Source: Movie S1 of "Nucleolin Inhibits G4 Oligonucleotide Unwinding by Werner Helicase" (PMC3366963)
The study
The authors ask whether two human nuclear proteins, the Werner helicase (WRN) and the RNA-binding protein nucleolin (NCL), physically interact, and what this might mean for the response to DNA damage. Both proteins were already known to occur in the nucleolus and the nucleoplasm.

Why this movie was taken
It is the live-cell counterpart of experiments on fixed, antibody-stained cells. U2OS human cells were co-transfected with GFP-NCL (green) and RFP-WRN (red); yellow or orange means overlapping signal. The cells received 15 µM camptothecin, a topoisomerase I inhibitor that causes DNA breaks, and were imaged immediately on a confocal microscope. One merged panel; the grey background looks like transmitted light, but this is not stated. The caption gives a 240 min series at 2 min per frame, although the figure legend calls the series 120 min; no clock is visible in the two frames supplied. Scale bar 10 µm.

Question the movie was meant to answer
Where are the two tagged proteins within the cells, and does the distribution of either one, or their overlap, change with time in the drug?

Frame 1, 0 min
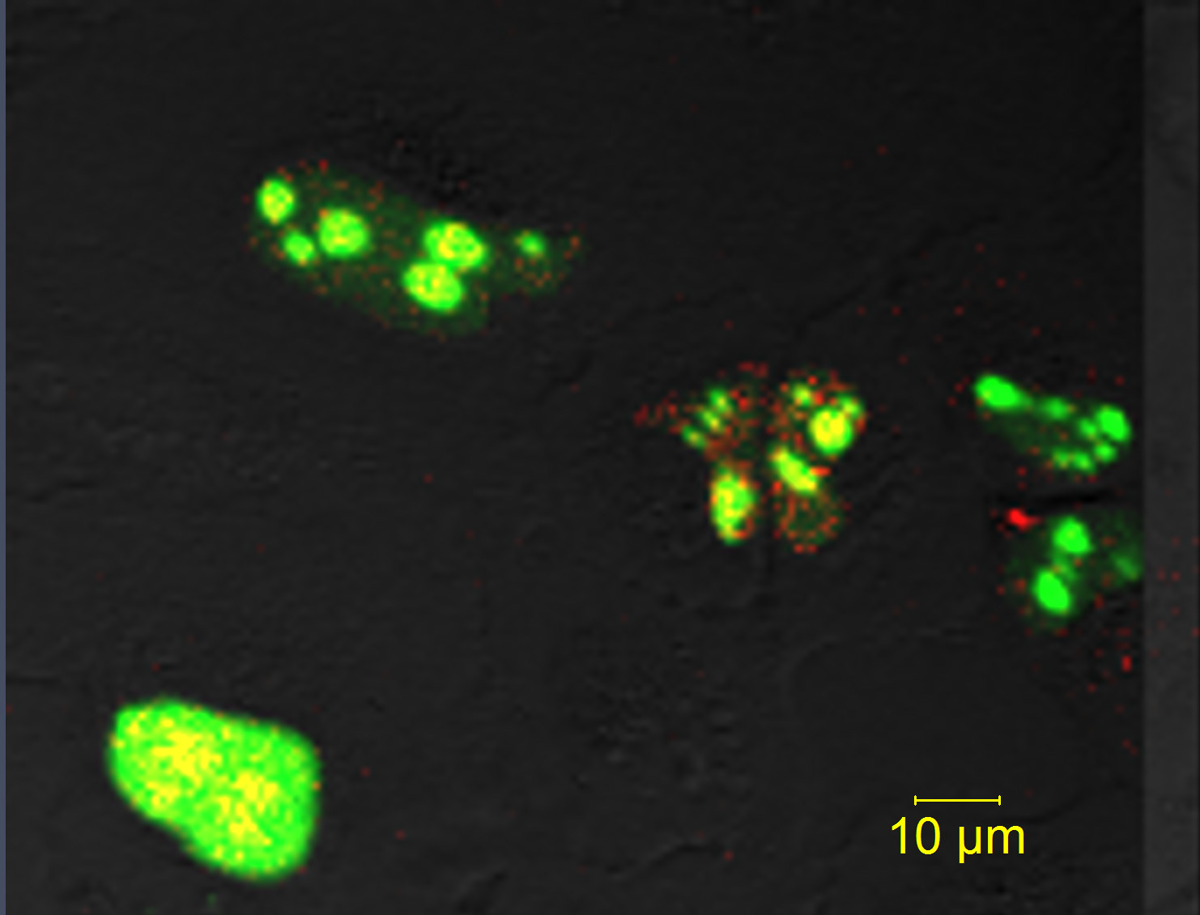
Each of these U2OS cells carries tagged copies of two proteins that share the nucleolus, where ribosomal DNA is transcribed and ribosomes are assembled. Nucleolin (GFP-NCL) binds pre-ribosomal RNA there. WRN (RFP-WRN) is a helicase and exonuclease that helps repair DNA and restart stalled replication forks. Camptothecin traps topoisomerase I on nicked DNA, so replication forks that collide with it break, and RNA polymerases stall. In other studies camptothecin moves WRN from nucleoli into the nucleoplasm (PMC4924640, PMC6624289), and nucleolin is reported to respond to such stress too; the movie asks whether they do so here, and together.

At the start, most cells hold nucleolin in nucleoli. The elongated nucleus concentrates GFP-NCL in several rounded bodies above a faint nucleoplasmic pool, and WRN is strongly enriched in the larger ones. The large nucleus is different: nucleolin fills it, with WRN densest in two central patches, probably nucleoli. It may overexpress GFP-NCL or already be stressed. The central group has WRN grains around its WRN-rich nucleolin bodies, in small, lobed compartments that may be abnormal nuclei. The two neighbours beyond it show nucleolin with little WRN, apart from one bright WRN cluster already at the lower nucleus's margin, so expression varies. Nucleolar GFP-NCL is near saturation, so its brightness can hide losses. Overlap shows shared location, not binding, and with no pre-drug frame this is only an approximate baseline.

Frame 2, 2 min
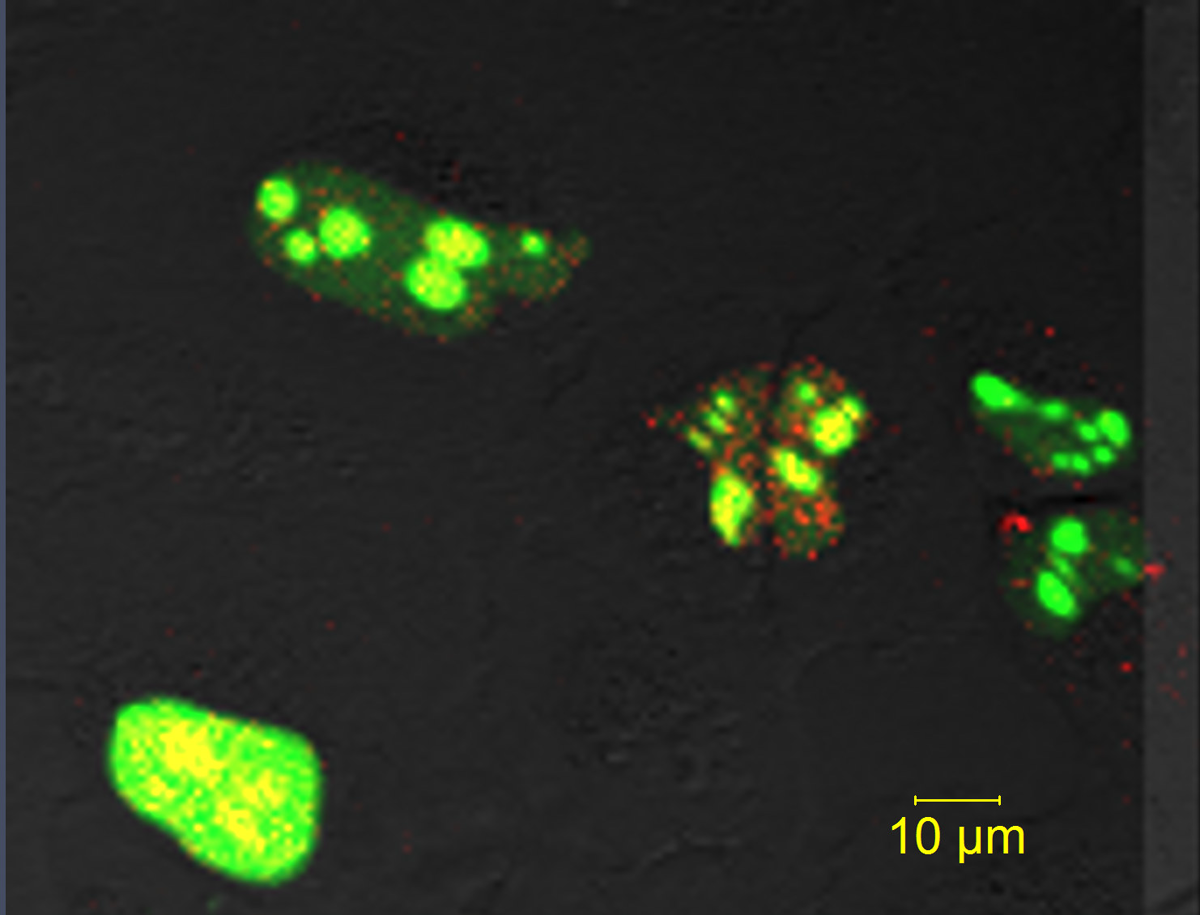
Nucleoli still hold nucleolin two minutes into the drug, and neither protein has clearly relocated. The elongated nucleus keeps all its GFP-NCL bodies, with WRN still overlapping the larger ones, and the large nucleus remains filled with nucleolin around its two WRN-rich patches. In other live-cell work nucleolar components exchange rapidly with the nucleoplasm (PMC7140423), so this stability suggests that binding sites, probably including pre-ribosomal RNA, still hold nucleolin. Camptothecin may already be trapping topoisomerase I, but this movie does not report that step.

Nucleoplasmic nucleolin looks slightly stronger in most cells, including the elongated nucleus and the lower of the two neighbours, which could be the first leakage from nucleoli. However, the nucleolin bodies look slightly larger at the same time rather than smaller, so a small focus shift is as likely; their brightness is too near saturation to show a loss. WRN grains are denser in one lobe of the central group, but sparse grains fluctuate too much for one interval to show recruitment.

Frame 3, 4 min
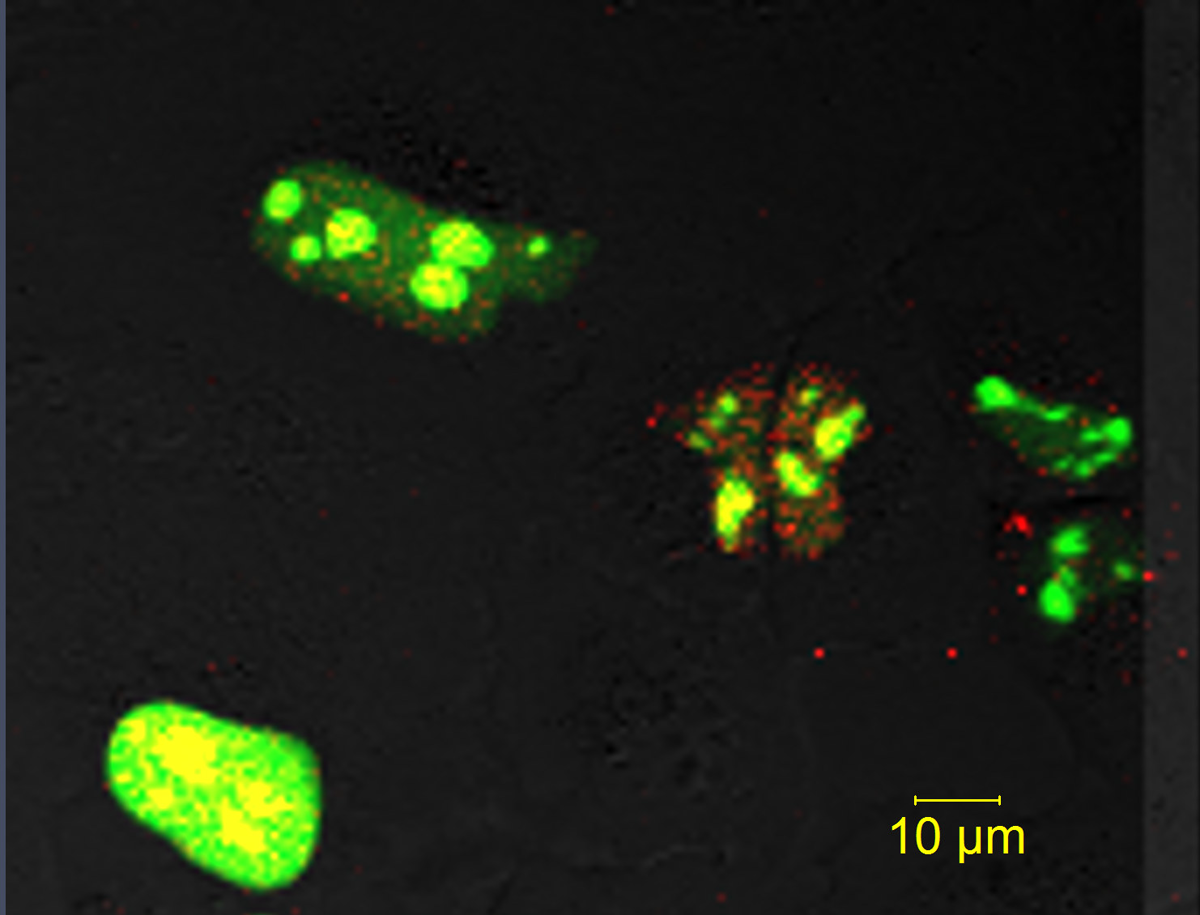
Nucleolin is still mostly nucleolar, but the elongated nucleus now gives the better hint of early release: its nucleoplasmic GFP-NCL has risen again, to clearly above its starting level. Its larger nucleoli keep their size, so nothing yet shows them emptying. If trapped topoisomerase I is already stalling RNA polymerase I, falling pre-ribosomal RNA would free nucleolin and in time let nucleoli shrink, but this movie does not measure rRNA synthesis.

The cells do not agree, however. In the two neighbours, nucleolin bodies turn from smooth and rounded to thinner and ragged, yet the lower cell's nucleoplasmic pool fades, so its earlier rise was not sustained leakage. Nucleolar remodelling is possible, but a focus change could alter these profiles too.

WRN stays with nucleolin in the larger nucleoli, and its overlap looks more solid in the large nucleus's two patches, with no clear exit. The dense grains in the central group's lower lobe have thinned, favouring fluctuation over recruitment.

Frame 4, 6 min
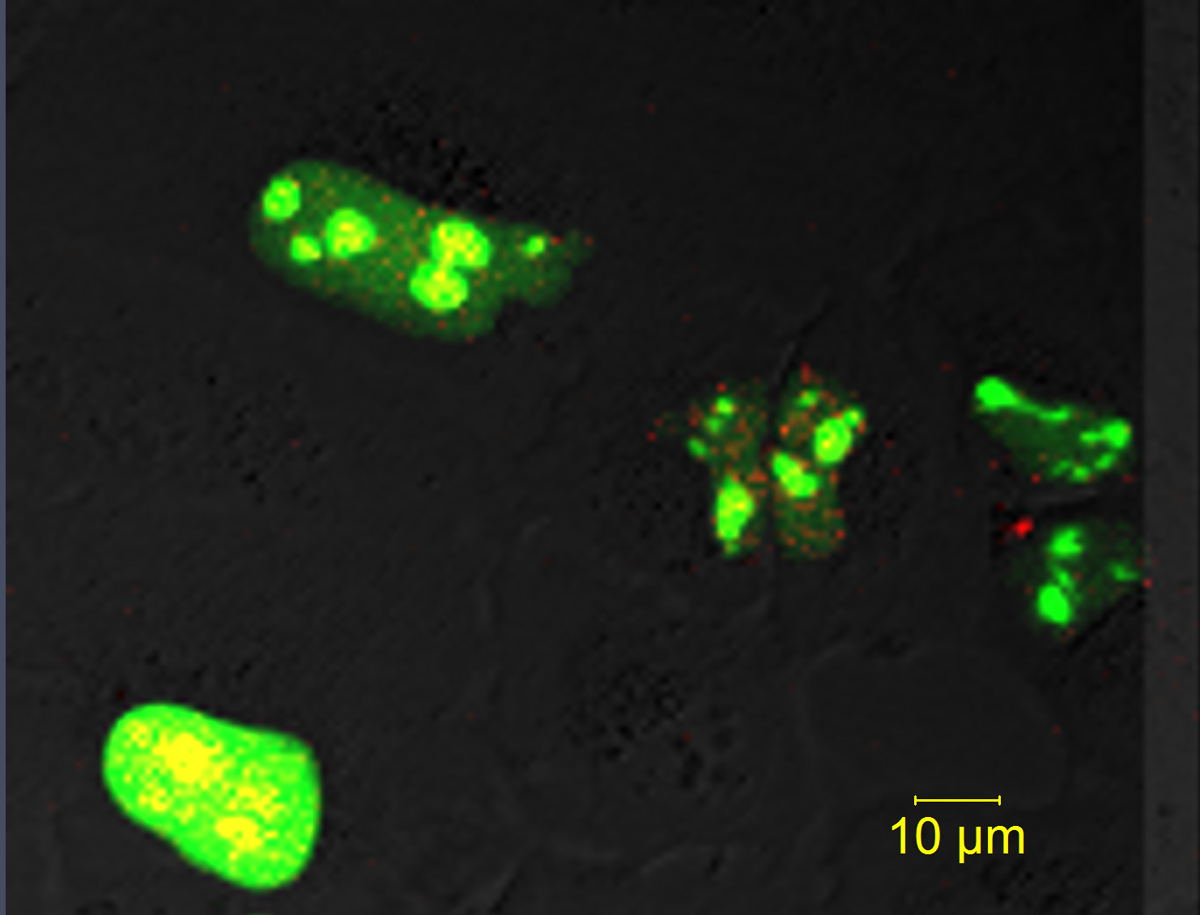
WRN signal falls in every WRN-expressing cell, but this does not look like WRN moving out of nucleoli. In the central group, RFP-WRN weakens by about half both within the nucleolin bodies and in the surrounding grains. The elongated nucleus loses overlap at its nucleolar edges, and the large nucleus loses it between its two patches. If WRN were leaving nucleoli, the nucleoplasm should gain what they lose. Scattered RFP specks outside the cells also become fewer than at 4 min, so a drop in RFP detection or a focus change is more likely than protein loss; bleaching may contribute. The more solid overlap noted at 4 min was therefore probably fluctuation.

Nucleolin still occupies its nucleoli. A faint GFP-NCL pool is now clearer in the central group's nucleoplasm and stronger again in both neighbours. That could be early release, but the nucleolin bodies have not shrunk, and their near-saturated brightness could hide a small loss, so release from them is not shown.

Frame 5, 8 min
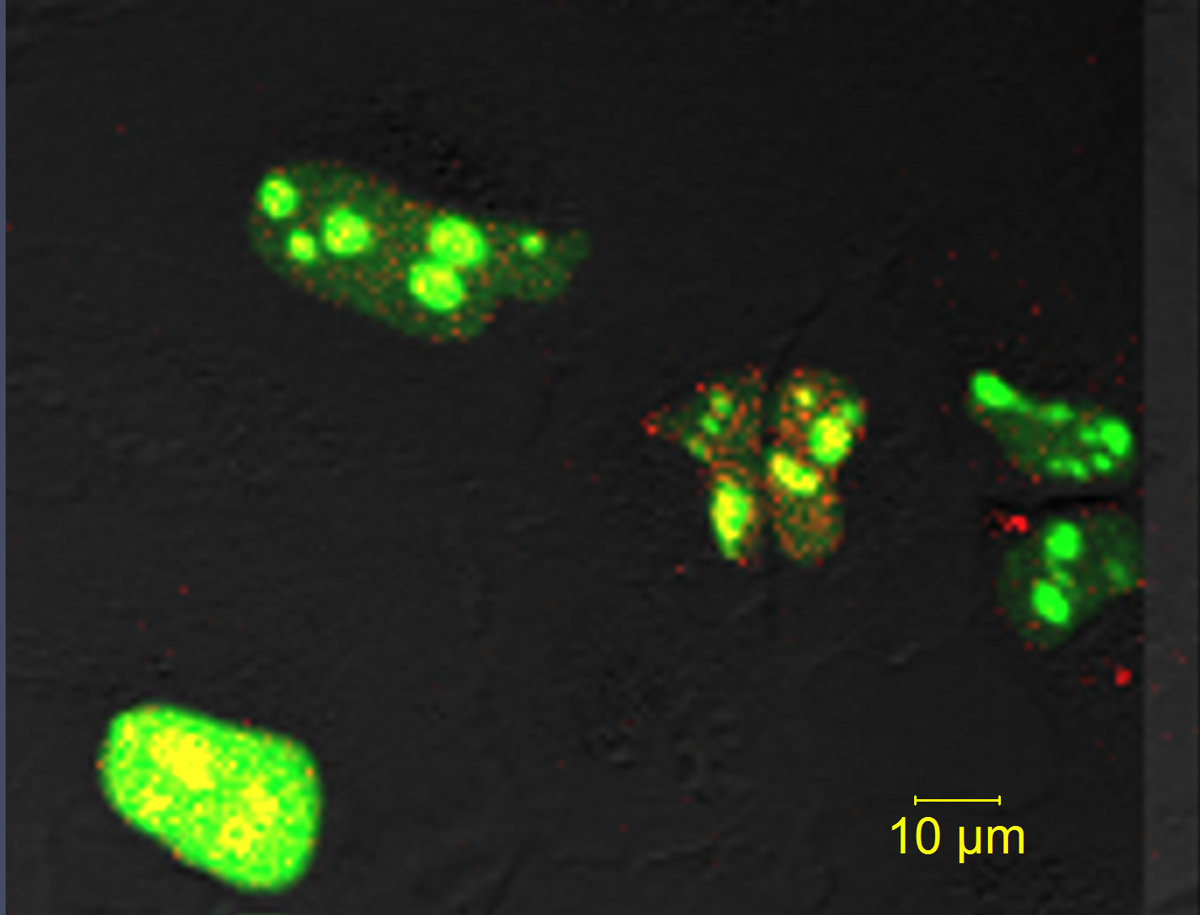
WRN signal recovers in the central group and the large nucleus, so the fall at 6 min was not lasting protein loss or simple bleaching. In the central group, RFP-WRN rises within the nucleolin bodies and in the surrounding nucleoplasmic grains together. Movement from one compartment to the other should make them change in opposite directions. RFP specks outside the cells also return in part, which again points to focus or detection. The elongated nucleus differs: its nucleoplasmic grains are denser than at the start while its larger nucleoli stay weaker, so nucleolar WRN has gone from about six times the nucleoplasmic level to about five. That is the direction of exit, but one frame cannot establish it.

Nucleolin remains mostly nucleolar. The elongated nucleus's nucleoplasmic GFP-NCL dims from its 6 min level but stays above where it began, so early release is neither shown nor excluded. Both neighbours' nucleolin bodies are smoother and rounder again, so their ragged look at 4 min was probably focus rather than remodelling. The lower neighbour's nucleoplasmic pool now reaches a wider nuclear outline, which a different optical section could also explain. Any camptothecin effect on rRNA synthesis has not yet clearly displaced nucleolin.

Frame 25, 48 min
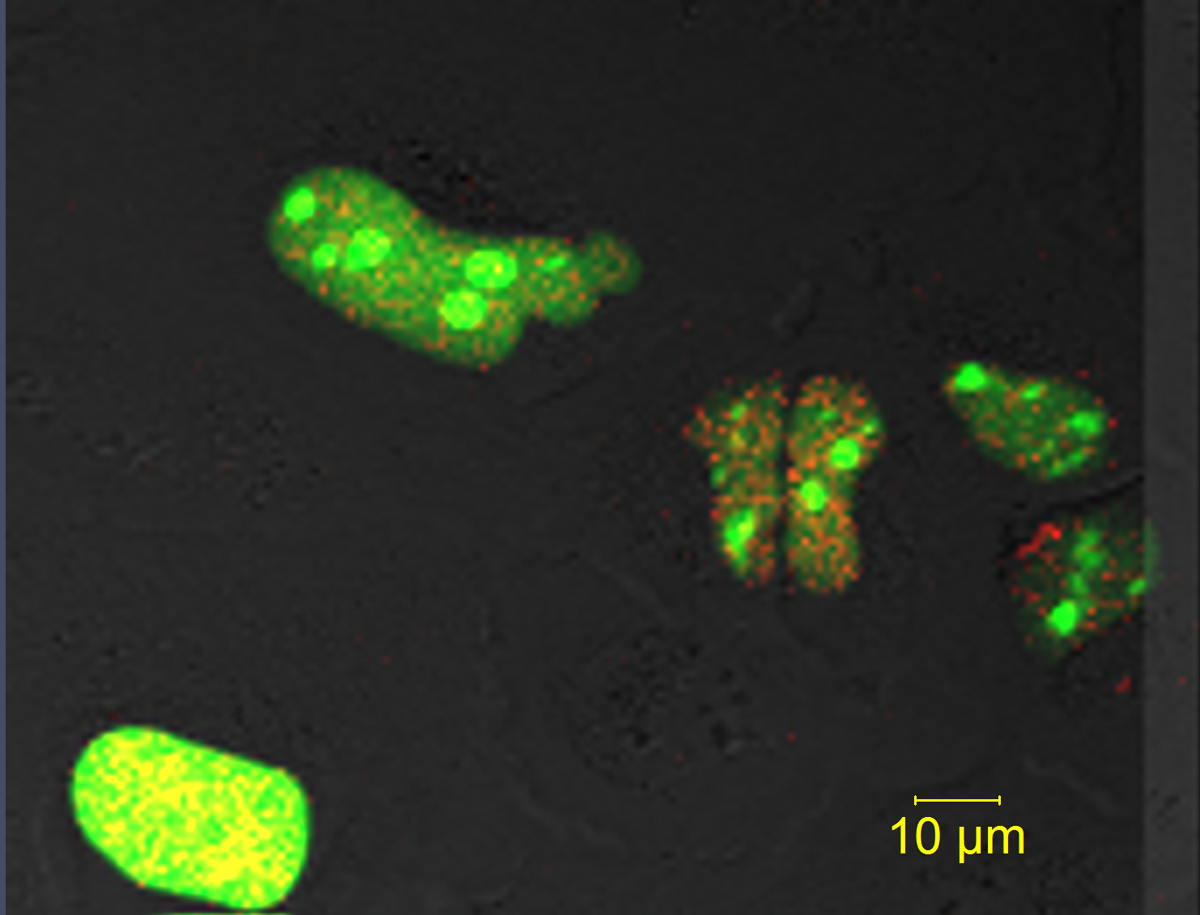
WRN has now largely lost its nucleolar enrichment in both the elongated nucleus and the central group, so the 8 min doubt about release applied only to the earliest minutes. The loss is gradual. Nucleolar RFP-WRN in the elongated nucleus drops from about six times the nucleoplasmic level to about 1.5 times, and in the central group from about 2.5 times to parity; roughly half the excess is gone by 15–20 min in both. Each nucleus keeps about the same total WRN signal, apart from brief recovering dips, so the protein has moved rather than faded. The large nucleus's two patches even out more slowly. In other U2OS cells YFP-WRN relocated about 60 min after camptothecin (PMC4924640).

Nucleolin's exit is partial. Nucleoplasmic GFP-NCL about doubles in the elongated nucleus and central group while their nucleolar bodies look smaller but persist. The neighbours' bodies look small only at this point of a focus swing, being full-sized minutes before and after. Both neighbours gain WRN signal without a nucleolar store to empty, so focus or expression also contributes. Camptothecin probably stalls RNA polymerase I, leaving less pre-ribosomal RNA to hold nucleolin, while WRN may be drawn to broken forks; the movie measures neither. Sharing the nucleoplasm does not show they moved as a complex, and without an untreated control imaging stress remains possible.

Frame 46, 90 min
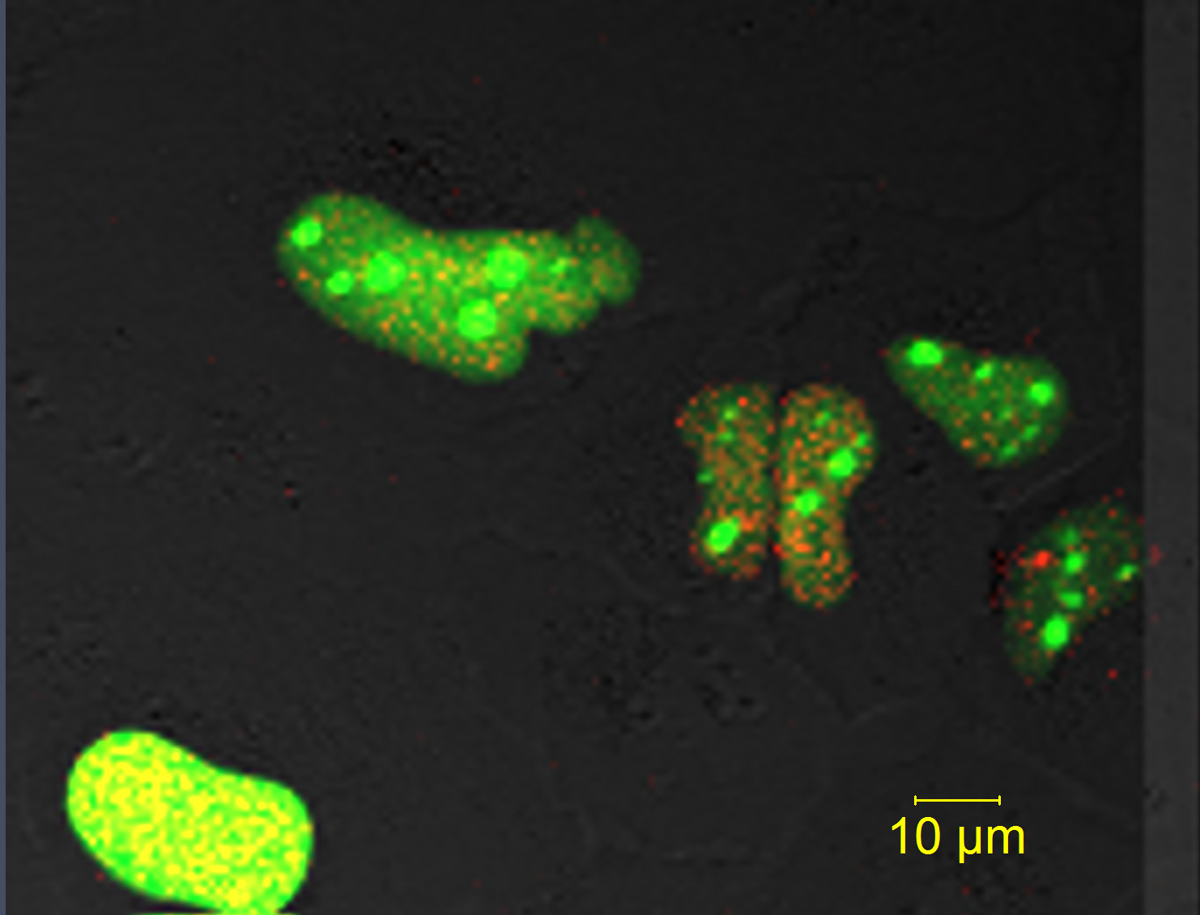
The redistribution seen by 48 min has lasted, and now looks closer to a plateau than to continuing release. In the central group, RFP-WRN still fills the nucleoplasm and stays largely out of the nucleolin bodies. In the elongated nucleus, the slight enrichment left at 48 min has faded, so its nucleoli hold no more WRN than the nucleoplasm around them; this completes the loss already under way rather than starting a later one. WRN signal dips briefly in all cells about every 14 min and recovers, a regularity that fits the imaging rather than biology, but it never regains its nucleolar enrichment, which supports a real change of location.

Nucleolin keeps two pools: GFP-NCL remains in the nucleoplasm, yet nucleoli still hold a bright share. Those in both neighbours are rounder and more separate, although focus contributes. In other cells, nucleoli become compact and spherical when an inhibitor blocks ribosome synthesis (PMC9385865), so stalled rRNA synthesis is a plausible cause. Perhaps remaining RNA or protein partners retain nucleolin, while WRN has weaker nucleolar anchorage.

The large nucleus has become slightly indented, probably under cytoskeletal force, but its WRN speckle shows no new pattern.

